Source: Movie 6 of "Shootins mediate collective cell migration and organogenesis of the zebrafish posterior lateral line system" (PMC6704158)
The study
Shootin1 is a protein known from nerve growth cones, where it links moving actin filaments to the surface outside the cell. The authors make zebrafish with mutations in shootin1, shootin3 or both, and examine the posterior lateral line primordium, a group of cells that in normal development travels along the trunk towards the tail and deposits clusters that become sense organs (neuromasts).

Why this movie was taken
It is one of a set comparing wild-type, single-mutant and double-mutant embryos. This embryo is a shootin3-/- single mutant (13-bp deletion, early stop codon) carrying SAIGFF213A;UAS:GFP, which makes GFP (green) in the primordium. Other green cells in the view are not identified by the paper. Single panel; images every 20 min, from about 32 to 38 h after fertilization. No clock or scale bar is visible in the first and last frames, and the direction of head and tail is not stated.

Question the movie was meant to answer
How does the primordium behave over these hours in an embryo lacking shootin3, compared with a wild-type embryo?

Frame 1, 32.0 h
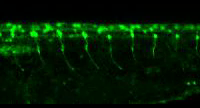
The posterior lateral line primordium is a cohesive group of roughly a hundred epithelial cells that crawls beneath the skin along the flank. In normal embryos, its cells follow Cxcl12a laid down along the horizontal myoseptum. Leading cells sense this chemokine through Cxcr4b, while trailing cells take it up through Ackr3b, so the group sustains its own gradient. Trailing cells form rosettes that are left behind as future neuromasts. To advance, the cells must turn actin flow into traction on their surroundings, the coupling job shootin1 does in growth cones. This embryo lacks functional shootin3, so the movie tests whether the primordium can still advance and stay together without it, perhaps because shootin1 suffices.

At 32 h the primordium is probably the compact GFP-positive band at mid-flank, its blunt front reaching the first strongly labelled ventral process and its rear still out of view. Dorsally, GFP marks spinal cord cells. The segmentally repeated cells sending processes ventrally are probably caudal primary motor neurons, which this driver labels in other work. Ahead of the primordium the ventral margin of the trunk rises, probably where the yolk extension ends, so tailward lies that way. The brightly labelled part of the processes is shorter there, but a faint process already runs far ventrally in one of these segments, so labelled length is not a safe guide to axon age. One frame cannot show movement, but those segmental processes provide landmarks for measuring it.

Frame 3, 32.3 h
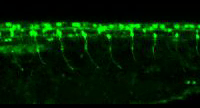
The shootin3-/- primordium is advancing. Its front has passed the first strongly labelled motor process and now lies roughly half a segment beyond its earlier position, while the segmental neurons have stayed in place. This shift relative to fixed landmarks supports identifying the band as the primordium and the direction of travel as tailward, toward the end of the trunk where the ventral margin rises. If a segment is about 50–60 µm long, as is typical at this age, the front covered very roughly 25–30 µm in 20 min, within the range reported for wild-type primordia.

The newly advanced tip is dimmer than the cells behind but continuous with them, so the leading cells have probably moved forward without breaking from the group. They must therefore still turn actin flow into traction without shootin3, perhaps through shootin1 or other adhesion links. The primordium normally lies just beneath the skin, so it probably crosses superficial to the motor axon rather than being blocked by it. The rear remains out of view, so deposition cannot be judged.

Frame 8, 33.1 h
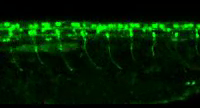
The shootin3-/- primordium keeps advancing as one body, and its rear has now come into view. The front has passed the next motor axon and is approaching the one after, a gain of about one and a quarter segments. With the same assumed segment length, that is roughly 60–75 µm in about 45 min, close to the earlier rate and still within the usual wild-type range.

The rear has moved tailward too and now tapers just past the first motor axon in view. The group spans about two and a half segments, with no gap between leading and trailing cells. Traction at the front therefore seems to be matched by movement behind, as expected if cadherin junctions and a self-maintained Cxcl12a gradient keep the cells coupled without shootin3.

A faint strand trails from the rear; it may be interneuromast cells or lateral line axons, but no separate cluster has been deposited here yet. The motor axons hold their positions as the group passes, supporting a superficial route.

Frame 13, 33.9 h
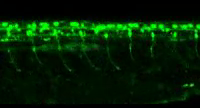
The shootin3-/- primordium keeps moving tailward at a fairly even pace, with front and rear advancing together. Its front has crossed the next motor axon and lies more than half a segment beyond it, while its rear now tapers near the second axon in view. Each end gained a little under one segment, roughly 45–55 µm in about 45 min on the same assumed segment length. That is somewhat less than the last interval, but the dim edges make a real slowdown uncertain. Because the group stays about two and a half segments long, traction and cell coupling still appear balanced without shootin3.

The primordium looks dimmer and patchier. The patches could reflect rosettes, uneven GFP or a change in depth, so they do not show cell loss. The bright spot left at the second axon was already there while the group covered it and stays with the axon, so it is probably a swelling or branch near the horizontal myoseptum, not a deposited neuromast. A faint strand still trails behind, but no distinct cluster has separated.

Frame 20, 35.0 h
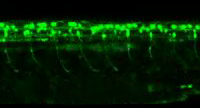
The shootin3-/- primordium is still crawling tailward, but its trailing cells are beginning to lag behind its front. The front has crossed two more motor axons, gaining about one and a half segments, roughly 75–95 µm in about 65 min on the assumed segment length. The possible slowdown noted at 33.9 h was therefore not sustained, and leading-cell traction evidently persists without shootin3.

The rear gained only about one segment and now tapers just past the next axon. It advanced steadily through the interval, but each time by less than the front, so the group stretched to roughly three segments. The trailing cells have not stopped; they are simply slower than the leaders. They now form a brighter rear clump joined to the cells ahead by dimmer GFP. This could be a rosette slowing before deposition: in wild-type embryos each deposition follows a progressive slowing of about 20 cells at the trailing edge (PMC1847803). Faint labelling makes the rear edge uncertain, however, and no cluster has clearly separated.

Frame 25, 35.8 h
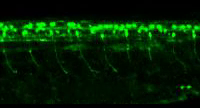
The shootin3-/- primordium has deposited a cluster, almost certainly a proneuromast, while the rest of the group crawls on tailward. The rear clump that was lagging at 35.0 h has stayed beside the same motor axon and is now a compact, spindle-shaped body. A dark gap opened ahead of it early in the interval and has since widened to about one segment. This supports the earlier suggestion that a rosette was slowing before release, and suggests that rosette formation and deposition can proceed without shootin3. In wild-type primordia, Fgf signalling organises such rosettes, and trailing cells are left behind as they slow relative to the cells ahead. Any thin chain of interneuromast cells spanning the gap is too dim to resolve.

The front has crossed another axon and gained about one and a quarter segments, roughly 60–75 µm in 45 min on the assumed segment length. Migration therefore continues at about the earlier pace, and shedding the cluster returns the moving group to roughly two and a half segments. Its leading part remains dim and patchy, so its exact edge is uncertain.

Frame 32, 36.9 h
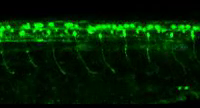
The shootin3-/- primordium is still moving tailward, and the cluster it released is settling into a proneuromast. The deposited cells have pulled together from a long spindle into a shorter, rounder body. Their centre has crept from just behind the adjacent motor axon to just ahead of it, so they did not stop completely at release. In wild-type embryos too, deposited cells slow gradually, and apical constriction keeps the rosette compact; the same probably applies here.

The front has crossed another motor axon and gained slightly more than one segment, roughly 55–65 µm in about 65 min on the assumed segment length. That is slower than before, but the leading cells are now so faint that a real slowdown is uncertain. The rear has moved at least as far, so the gap behind it has widened to about two segments. Interneuromast cells may bridge this gap, but they cannot be resolved. No second cluster has clearly separated.

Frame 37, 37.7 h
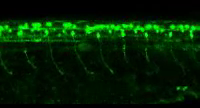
The shootin3-/- primordium keeps crawling tailward. Its front has crossed another motor axon and now reaches, or has passed, the edge of the view, so the gain of at least half a segment (roughly 25–30 µm or more on the assumed length) is a minimum. Whether the slowdown suggested at 36.9 h is real therefore cannot be settled from the front. The rear has moved about a third to half a segment past its nearest axon, though its faint edge makes this approximate, and the gap behind it is now about two and a half segments.

The deposited proneuromast keeps the compact shape it had at 36.9 h and has crept roughly a tenth of a segment or slightly more tailward of its axon, while the primordium pulls away many times faster. This fits cells that keep their junctions and apical constriction while residual migration fades, so a cluster can stay compact without shootin3. A brighter clump near the rear of the moving group may be the next rosette, but it is still joined to dim cells ahead and no second cluster has clearly separated. Front-edge traction must still be sufficient, with shootin1 one possible substitute; this single mutant cannot test that.

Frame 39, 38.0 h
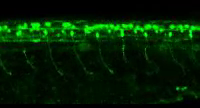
The deposited proneuromast is still creeping tailward, slowly, while the rest of the shootin3-/- primordium probably continues ahead of it. The compact cluster moves a few micrometres further from its motor axon, in the opposite direction to the slight headward drift of the surrounding trunk, so this is the cells' own movement and not drift. It is several times slower than the primordium's earlier advance. Deposited cells have therefore lost most of their migratory drive but not all of it, or are still being drawn along by cells trailing from the primordium. The cluster has not visibly scattered or lengthened.

The primordium's rear seems to have moved a small fraction of a segment ahead. It is so faint that this is only tentative, and with the front at or beyond the edge of view, speed cannot be judged. No second cluster has clearly separated.

Over these six hours, cells lacking functional shootin3 migrated together, deposited one cluster and left it to compact. Shootin3 is therefore not strictly required for these steps here. Compensation by shootin1 remains a guess, and subtle differences in speed or spacing need wild-type and double-mutant embryos for comparison.

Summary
The posterior lateral line primordium crawls tailward under the skin as one epithelial group. In other work, leading cells follow Cxcl12a, trailing cells help form its gradient, and trailing rosettes slow and are left as proneuromasts. Here the shootin3-/- primordium, followed by GFP against the motor axons, had its front near the first strongly labelled axon at 32.0 h. By 33.1 h its rear was in view, and it spanned about two and a half segments. It stretched to about three by 35.0 h as its trailing cells advanced more slowly than its front. By 35.8 h a rear clump had separated as a probable proneuromast. It was compact by 36.9 h and still creeping slowly at 38.0 h, while the fainter primordium moved on towards the edge of view. From 32.0 to 36.9 h its front crossed nearly seven segments, about 1.4–1.6 segments/h depending on whether the labelled times or the stated 20-min interval is used; wild-type primordia are reported at 1.5–1.7 somites/h (PMC1847803). Coupled traction, cohesion and deposition therefore continued without functional shootin3.

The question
The movie partly answers the question. In this embryo, the primordium lacking shootin3 migrates steadily and cohesively (32.0, 33.1 and 35.0 h), deposits one compact cluster (35.8–36.9 h) and continues tailward (37.7 h). Shootin3 is therefore not strictly required for these steps. In the companion wild-type movie the front advances at nearly the same rate in image distance and also leaves one cluster behind; counted in segments, the wild-type front is somewhat faster (about 0.6 against 0.5 segment per image), because its segments look shorter. The fronts in the shootin1-/- and double-mutant movies cover only about three quarters of the wild-type distance per image. That would fit shootin1 mattering more than shootin3, but there is one embryo per genotype and no scale bar, so a modest slowing or altered cluster spacing here could be missed. Substitution by shootin1 is plausible but is not tested by this movie alone.

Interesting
A brighter clump near the rear of the moving primordium (37.1–38.0 h) could be the next rosette preparing for release. I am unsure, since the group is faint and still joined. A longer movie with a membrane or apical-junction reporter would test whether it is deposited, and whether spacing matches wild type.

A GFP-positive line along the ventral spinal cord becomes continuous and reaches farther tailward between 35.0 and 38.0 h. It could be descending axons growing together, or newly visible fibres. The change is fairly clear, but its identity is uncertain. Single-neuron labelling or photoconversion would show where the fibres originate.

The deposited cluster rounds up (35.8–36.9 h) and creeps past its motor axon without fully stopping by 38.0 h. Migratory drive may fade gradually while rosette tension persists, or trailing cells may still tug on it. The creep and rounding are fairly certain, their cause is not. Membrane and myosin reporters, with Fgf or Rho-kinase inhibition or cutting of the trailing cells after deposition, would test this.

